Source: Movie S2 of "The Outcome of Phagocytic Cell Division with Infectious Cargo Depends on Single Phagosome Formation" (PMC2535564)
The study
The authors film mouse macrophage-like cells (J774.16 line) that have taken up Cryptococcus yeasts or inert polystyrene beads, and ask what happens to the ingested particles when the host cell divides. They compare the counts in daughter cells with a chance model.

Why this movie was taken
It is an example recording from the time-lapse set. The matching figure identifies the particles as live C. neoformans strain 24067, a strain with a capsule, opsonised with anti-capsular antibody 18B7. Host cells were activated with LPS and interferon gamma, given yeast for 60 min, washed once and filmed at 37°C. Single grey-scale transmitted-light panel, with no fluorescent marker; contrast method not stated. The figure images were collected at 20×. One frame every 4 min; the printed clock runs from 0 to 756 min, and 0 is about 1 h after yeast were added. No scale bar in the frames.

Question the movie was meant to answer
What happens to the host cell and its ingested yeasts over time, and where do the yeasts end up?

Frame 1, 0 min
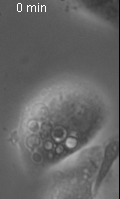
This J774 macrophage is carrying a heavy load of *Cryptococcus*, held in phagosomes about an hour after the yeasts were added. The polysaccharide capsule normally hinders uptake, but antibody 18B7 coats it and lets Fcγ receptors grip the yeast and drive actin-based engulfment. LPS and interferon gamma raise the cell's killing capacity. In other work, phagosomes then acidify and fuse with lysosomes, yet *C. neoformans* often survives, buds inside, and sometimes leaves a living host.

J774 cells also keep proliferating, so a loaded cell may enter mitosis. The experiment asks whether its cargo is then shared between daughters by chance, or whether something, such as phagosomes fusing or clustering, biases the outcome.

At present the host shows no sign of division: it is broad and has no cleavage furrow. Roughly ten round bodies crowd one side, leaving granular cytoplasm, which probably includes the nucleus, on the other. The sharply refractile ones are probably walled yeasts; the paler, thin-rimmed ones could be yeasts out of focus, roomy phagosomes or empty vacuoles. Most look separate, although they lie close enough that shared phagosomes cannot be excluded. One frame cannot show which yeasts are alive, and no bud is unmistakable.

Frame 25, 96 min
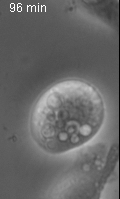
The macrophage is rounding up and loosening its grip on the substrate, probably on entering mitosis. It kept its spread shape for about an hour, then drew in its margins by 80 min and was a compact oval with a sharp edge at 96 min. A pointed attachment on the yeast-laden side thinned to a strand, then parted, leaving a remnant behind.

In other dividing cells, Cdk1 activity dismantles focal adhesions while RhoA-driven actomyosin stiffens the cortex, making a round space for the spindle. No chromosome plate or furrow is visible, so contraction from stress or early death remains possible, although the smooth, unblebbed edge fits mitosis better.

The larger bodies moved inward with the shrinking cell and largely kept their neighbours, so rounding has packed the cargo without mixing it. The small bright body at the rim of the ring-shaped one became more distinct and now overlaps its interior; it could be a bud, a second yeast or a focus effect in the thicker cell.

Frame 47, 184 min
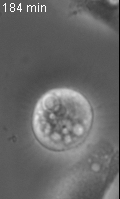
The macrophage finished rounding but has not divided. It went from an oval at 96 min to nearly circular by about 140 min, then shrank only slightly further through 184 min with no visible furrow. Fine radial threads around it, faint from about 136 min and clearer from about 150 min, look like retraction fibres, the thin membrane tethers that in other cells anchor a rounded mitotic cell.

This long pause weakens, without excluding, simple mitotic entry: in three other divisions filmed for the same study, macrophages carrying particles went from rounding to furrowing within about half an hour. Bulky cargo might be hindering spindle assembly and holding the checkpoint on, although one of those faster cells carried even more yeasts; rounding may instead reflect stress. The smooth, intact edge gives no sign of lysis, and no chromosome plate can be identified.

The larger yeast-like bodies keep roughly the same order, forming an arc beside the granular zone, so there is still little mixing. The ring-shaped body and its small bright partner fade and partly reappear, favouring focus changes in a taller cell over budding.

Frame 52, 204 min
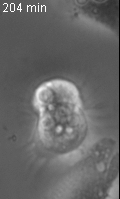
The macrophage has begun cytokinesis, so the long rounded pause was most likely a slow mitosis rather than stress or early death. It narrowed and lengthened from about 192 min, formed shoulders by 196 min, and by 200–204 min was constricted on both sides into two joined lobes.

In other animal cells, falling Cdk1 activity at anaphase lets the spindle midzone, through Ect2, switch on RhoA at the equator, where an actomyosin ring tightens (PMC3763371). That probably drives this furrow, though the chromosomes cannot be made out. Retraction fibres still radiate from the cell, so some anchorage remains.

The furrow is forming across the cargo. The largest pale body lies in one lobe with a small refractile body close to the furrow. Most of the other recognisable bodies, including two bright ones, lie in the other lobe. A dim ring between them, probably the ring-shaped body followed since the start, lies at the cleavage plane itself. The bodies drew closer together during elongation, but neighbours largely stayed neighbours. Their initial positions and the cleavage plane may therefore set the split, but the lobes remain broadly connected, so the allocation is not final.

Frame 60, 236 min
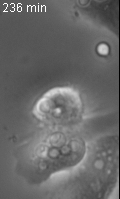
The macrophage has split into two daughters, and its cargo has divided unequally. From 208 to 216 min a large ring holding a small bright body sat in the narrowing neck, then moved into one daughter by about 224 min, leaving a pale gap between the cell bodies. It is probably the ring-shaped body followed since the start, so even a bulky body in the furrow did not block cleavage. A midbody bridge could still span the gap, since abscission cannot be seen here.

That daughter now holds six or seven recognisable bodies. Its sister has the largest pale body, the small refractile one from beside the furrow and probably a dark round one. Their starting sides largely predicted this split, but one division cannot distinguish bias from chance.

The heavily loaded daughter respread first, flattening from 216 min and extending a broad lamella by 236 min, probably through Rac-driven actin and renewed adhesion at mitotic exit. Its sister remains rounder. Flattening brings the cargo into focus: the large ring contains an off-centre refractile body, either a yeast in a roomy phagosome or a structure inside one large yeast. Yeast survival remains unknown.

A free round body, about as wide as the largest rings, enters from 228 min beside a neighbouring macrophage and away from both daughters, so it is no evidence of expulsion.

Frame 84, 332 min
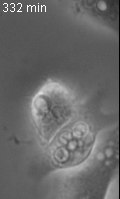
The daughters have not settled into stable spreading: they remain motile and end up pressed together. The heavily loaded daughter withdrew its lamella and was a compact oval by about 268 min. Its sister first rounded further, then stretched toward it from about 284 min; by 316–332 min the two meet along a straight border. Local shifts between Rac-driven protrusion and RhoA-driven contraction probably explain this. Contact alone does not show refusion: J774 daughters that failed to separate around fungal hyphae merged about 45 min after cytokinesis began (PMC3430961), whereas this border is distinct two hours on.

The loaded daughter's cargo bends and turns as a cluster but keeps its neighbours; one refractile body comes to overlap the uppermost ring. Two small rings left beside the retracting margin are drawn back within the cell outline by about 312 min, so they were retained. Several large rings enclose smaller structures, though roomy phagosomes cannot be told from the contents of large yeasts.

The lighter daughter reveals two more small bodies as it changes shape, about five in all. They may have been hidden at cleavage, or be buds or vacuoles.

The free body drifting past shows a small attached one from 264 min, probably a bud, so yeasts in this culture can probably still grow.

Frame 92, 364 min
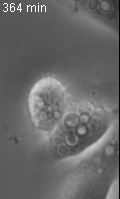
The sisters swap behaviour: the heavily loaded daughter respreads while the lighter one rounds up. The loaded daughter flattens quickly between 336 and 344 min, then stays low and broad against the neighbouring macrophage. Renewed Rac-driven protrusion and integrin adhesion are the likely cause, so its bulky cargo does not prevent spreading. Its sister pulls in its pointed end more gradually, becoming a compact oval by 364 min with fine projections at its edge, and their shared border shortens. Only about 2.5 h after cleavage, another mitosis is unlikely; cortical contraction during movement fits better.

Flattening resolves about seven bodies in the loaded daughter, which then largely keep their order. A refractile body that appeared inside the uppermost ring now sits beside it, so that earlier apparent enclosure was probably overlap in a thicker cell. Another large ring still encloses a smaller structure, consistent with a yeast in a roomy phagosome. Neither yeast transfer nor expulsion is visible.

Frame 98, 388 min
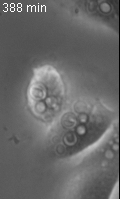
The lighter daughter is edging away from its sister while still compact, so their contact loosens without any sign of refusion or yeast transfer. It drifts gradually along its long axis, with short-lived projections and ruffles at its free edge, then forms a narrower, angular tip by 388 min. Weak Rac- and Cdc42-driven actin protrusion with contraction behind it probably explains this; its continued activity argues against death. The loaded daughter stays flat and keeps its cargo order.

Inside the loaded daughter's large ring, the small body changes position and outline repeatedly while the ring barely moves. This fits a yeast loosely suspended in a roomy phagosome. However, the ring is no wider than the free yeast-like body that drifted past earlier, so a vacuole or other structure moving within one large yeast is just as possible.

The lighter daughter now shows a large ring with internal structure and at least three smaller bodies. The ring's outline was faintly present before, and a focus shift at 388 min probably sharpened it, so this fits the share of about five bodies seen earlier, not sudden growth.

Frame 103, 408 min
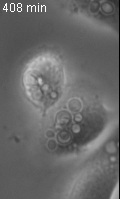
The lighter daughter has become polarised and is crawling away from its sister, turning the earlier drift into directed movement. The angular tip of 388 min was lost within minutes. Thin ruffles then spread ahead of the free end from about 396 min, and the cell body barely advanced until about 400 min, when it surged forward over the next 8 min, drawing the rear into a short, pointed tail by 408 min. This order fits Rac- and Arp2/3-driven protrusion first, then myosin contraction pulling against adhesions that release late at the back.

The loaded daughter stays flat, but its cargo glides slowly as a group away from the neighbouring macrophage, keeping its order; probably the whole cytoplasm is shifting. Two small rings lie near its outer margin, but a thin lamella could still cover them, so expulsion is not shown.

The lighter daughter carries its bodies along without visible loss. A bright crescent beside its large ring becomes more distinct. It lies where the small refractile body has sat since cleavage, so it is probably that body seen more sharply and not a new bud.

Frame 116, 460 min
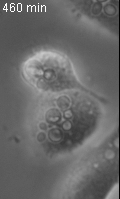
The daughters meet again mainly because the loaded one spreads toward its sister; the lighter one has not turned back. The lighter daughter keeps creeping away, though far more slowly than in its surge before 408 min, and its tail dwindles to a stub by about 424 min. The loaded daughter's margin advances behind it, and by 432 min the two share a straight border that then shifts along with the retreating cell. From about 440 min the lighter daughter also sends a long process with a ragged, widened end along the sister's margin, probably by Rac- and Cdc42-driven actin growth. By 460 min this had thinned to a strand without clearly shortening, as if contraction narrowed it while its tip stayed attached.

The loaded daughter's cargo glides further as one ordered group. The two small outer rings travel with it, which favours retention inside. The border stays distinct, with no visible yeast transfer.

In the lighter daughter, a dark-rimmed ring sharpens around a bright central body, perhaps a phagosomal yeast, while a smaller neighbour fades from view; focus or overlap could explain both.

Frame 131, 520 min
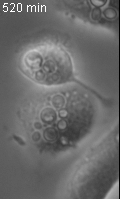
The lighter daughter is pulling away from its sister again, and the process it reached out with now trails as a tether. Its body held position until about 490–500 min, then shifted away as a pale gap opened along the old border. The strand's end briefly fanned out at 464–468 min; the strand then straightened while its widened tip stayed put, which suggests that tip adhesions still hold. A thin lamella lies ahead of the opposite edge from about 480 min, and short spiky projections crowd it by 520 min. Rac- and Arp2/3-driven protrusion there probably pulls against the anchored tail.

As the cell shifts, four of its bodies stand out: two large ones and two smaller rings, so the neighbour that seemed lost at 460 min was only out of focus. The bright body beside the largest can no longer be separated from it. The ring with the bright centre looks broader and paler, but focus could explain this without phagosome swelling.

The loaded daughter draws in the side facing the neighbouring macrophage, and its seven main bodies glide farther the other way, still in order. A dark speck becomes clear against the uppermost ring. Small bright vesicles appear near its margins, perhaps macropinosomes. No yeast leaves either daughter.

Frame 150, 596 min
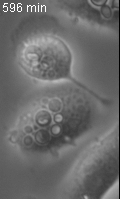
The lighter daughter is caught in a tug of war: it keeps pushing forward but cannot free its rear. A thin lamella spreads ahead of it, broadest by 596 min, with ruffles and spikes at its base, yet the body edges only slightly away from its sister. The tether stays taut and its widened tip has not moved for over an hour. Rac- and Arp2/3-driven protrusion is probably outpacing adhesion turnover at the tail, so myosin tension has not released it.

The loaded daughter meanwhile changes from a broad disc to a tapered oval. Its margin withdraws beside the neighbouring macrophage, and its seven main bodies glide further toward the tapering end, still in order. That end reaches the remnant the parent left on the substrate when it rounded up, which has lain there ever since. On contact, between 548 and 560 min, the remnant changes from a dark streak to a small loop at the cell's edge, so this is probably old material being gripped and not an expelled yeast.

The speck beside the uppermost ring widens to nearly twice its former size and becomes a small pale ring. It may be a bud or a swelling vacuole. Both daughters keep their shares; the lighter daughter's bodies blur and return together, indicating focus changes rather than loss.

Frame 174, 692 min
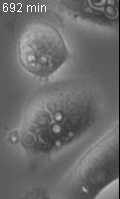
The lighter daughter has finally freed its rear, ending the tug of war. Its tether held until about 644 min, then by 660 min had shortened to a stub, while a second short process stuck out nearby; both were gone by 676 min. Hours of little movement followed by recoil within about 16 min fits tail adhesions failing under myosin tension. The cell barely surges, though: it rounds up and edges a little farther from its sister, so the tether was not its only brake. By 692 min short projections line the side facing the sister, and polarity is weak again.

The loaded daughter spreads a faint lamella toward the widening gap, probably by Rac-driven actin growth, while its seven main bodies stay in order. The small ring beside the uppermost one no longer clearly enlarges. Bright vesicles gather along the opposite margin, perhaps macropinosomes.

The loop at its tapering end now looks like a compact body with a bright centre. It still sits where the parent's remnant lay, and the parent was tethered there to a similar bright-centred body in the first hour, so it is probably a substrate-bound particle the daughter has gripped. No tracked yeast is missing.

In the lighter daughter, sharper focus at 676 min again separates the smaller bright body beside the largest. It has kept that place since cleavage, so it is an old passenger and not a new bud, and the total is again about five.

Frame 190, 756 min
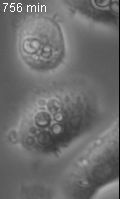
The two daughters end the recording separate, each still holding its yeast-like cargo, so division has shared the load without visible expulsion or transfer. The lighter daughter edges farther away, slowly widening the gap, while it stays compact and gradually loses its pointed corner by 756 min, with only short projections at its edge. Weak protrusion balanced by cortical tension probably keeps it from respreading.

Inside its largest ring, bright parts change position and outline from 712 min while the ring stays put. This fits one or more yeasts turning in a roomy phagosome, or structures shifting within one large yeast, although focus contributes.

The loaded daughter keeps its seven main bodies in order. The small pale ring beside the uppermost one persists at the size it had reached earlier, coming and going with focus; a bud that has stopped growing or a vacuole could look like this. The bright marginal vesicles dwindle by about 730 min, while actin-rich spikes probably form the bristles along that edge.

With seven main bodies in one daughter and about five in the other, both inherited a substantial share; one such division cannot exclude chance.

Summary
A J774 macrophage holds antibody-opsonised *Cryptococcus*, probably taken up through Fcγ receptors, in phagosomes that must share its cytoplasm with the division machinery. At 0 min it was spread, with roughly ten round bodies crowded on one side. It rounded by 96 min and stayed round without a furrow through 184 min, with retraction fibres probably anchoring it. It elongated from about 192 min and furrowed by 200–204 min, probably through an equatorial actomyosin ring. A large ring-shaped body sat in the neck until 216 min and then entered one daughter by about 224 min, so it did not block cleavage. The furrow parted the clustered cargo, and neighbours largely stayed together.

Both daughters then alternated between spreading and contraction. They touched around 316–332 min and again at 432 min, the second time mainly because the loaded daughter spread after its slowly retreating sister, without visible refusion. The lighter daughter pulled against a trailing tether until its tail shortened at about 644–660 min. The loaded daughter's cargo turned and later glided as an ordered group. Both daughters remained intact, separate and loaded at 756 min.

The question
The movie answers this partly. It clearly shows the host dividing (204–224 min) and both daughters keeping yeast-like bodies to the end (388, 520 and 756 min), with no visible expulsion, transfer or host lysis. Six or seven bodies were recognisable in one daughter and about three in the other just after cleavage; later, sharper views gave seven main bodies and about five. Focus changes, possible vacuoles and possible budding make exact counts unsafe. The compact body at the loaded daughter's edge sits where the parent left a remnant at about 90 min, so it is probably gripped debris and not an expelled yeast. One division cannot separate biased from random sharing; that needs many divisions compared with the chance model. Yeast survival is not shown.

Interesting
1. The host stayed rounded for roughly 100 min before cleavage, against about half an hour or less in three other particle-carrying macrophages from the same study. Bulky phagosomes might hinder spindle assembly and prolong the checkpoint, but one of the faster cells carried more yeasts, so load alone is a weak explanation. Film H2B and tubulin reporters in unloaded, bead-loaded and yeast-loaded cells, scoring the time from nuclear envelope breakdown to anaphase against load and body size.

2. Cargo neighbours largely stayed together through division, and seven bodies later moved as an ordered group. Phagosomes may be tethered, caged by cytoskeleton or simply packed. I am fairly confident of the order, less so of the mechanism. Track labelled yeasts and phagosome membranes in three dimensions, with acute microtubule or actin disruption after division.

3. Some bodies may be growing. A speck beside the loaded daughter's uppermost ring nearly doubled in width between about 500 and 580 min and then persisted, as a bud or a vacuole might, and a free yeast drifting past (264–276 min) carried a probable bud. Small structures also shifted inside large rings (about 388 min and after 712 min), but these rings are as wide as that free yeast, so each may be one large yeast and not a roomy phagosome. Confidence is moderate. Label the cell wall, capsule and LAMP1, with a viability reporter, and image in z-stacks.

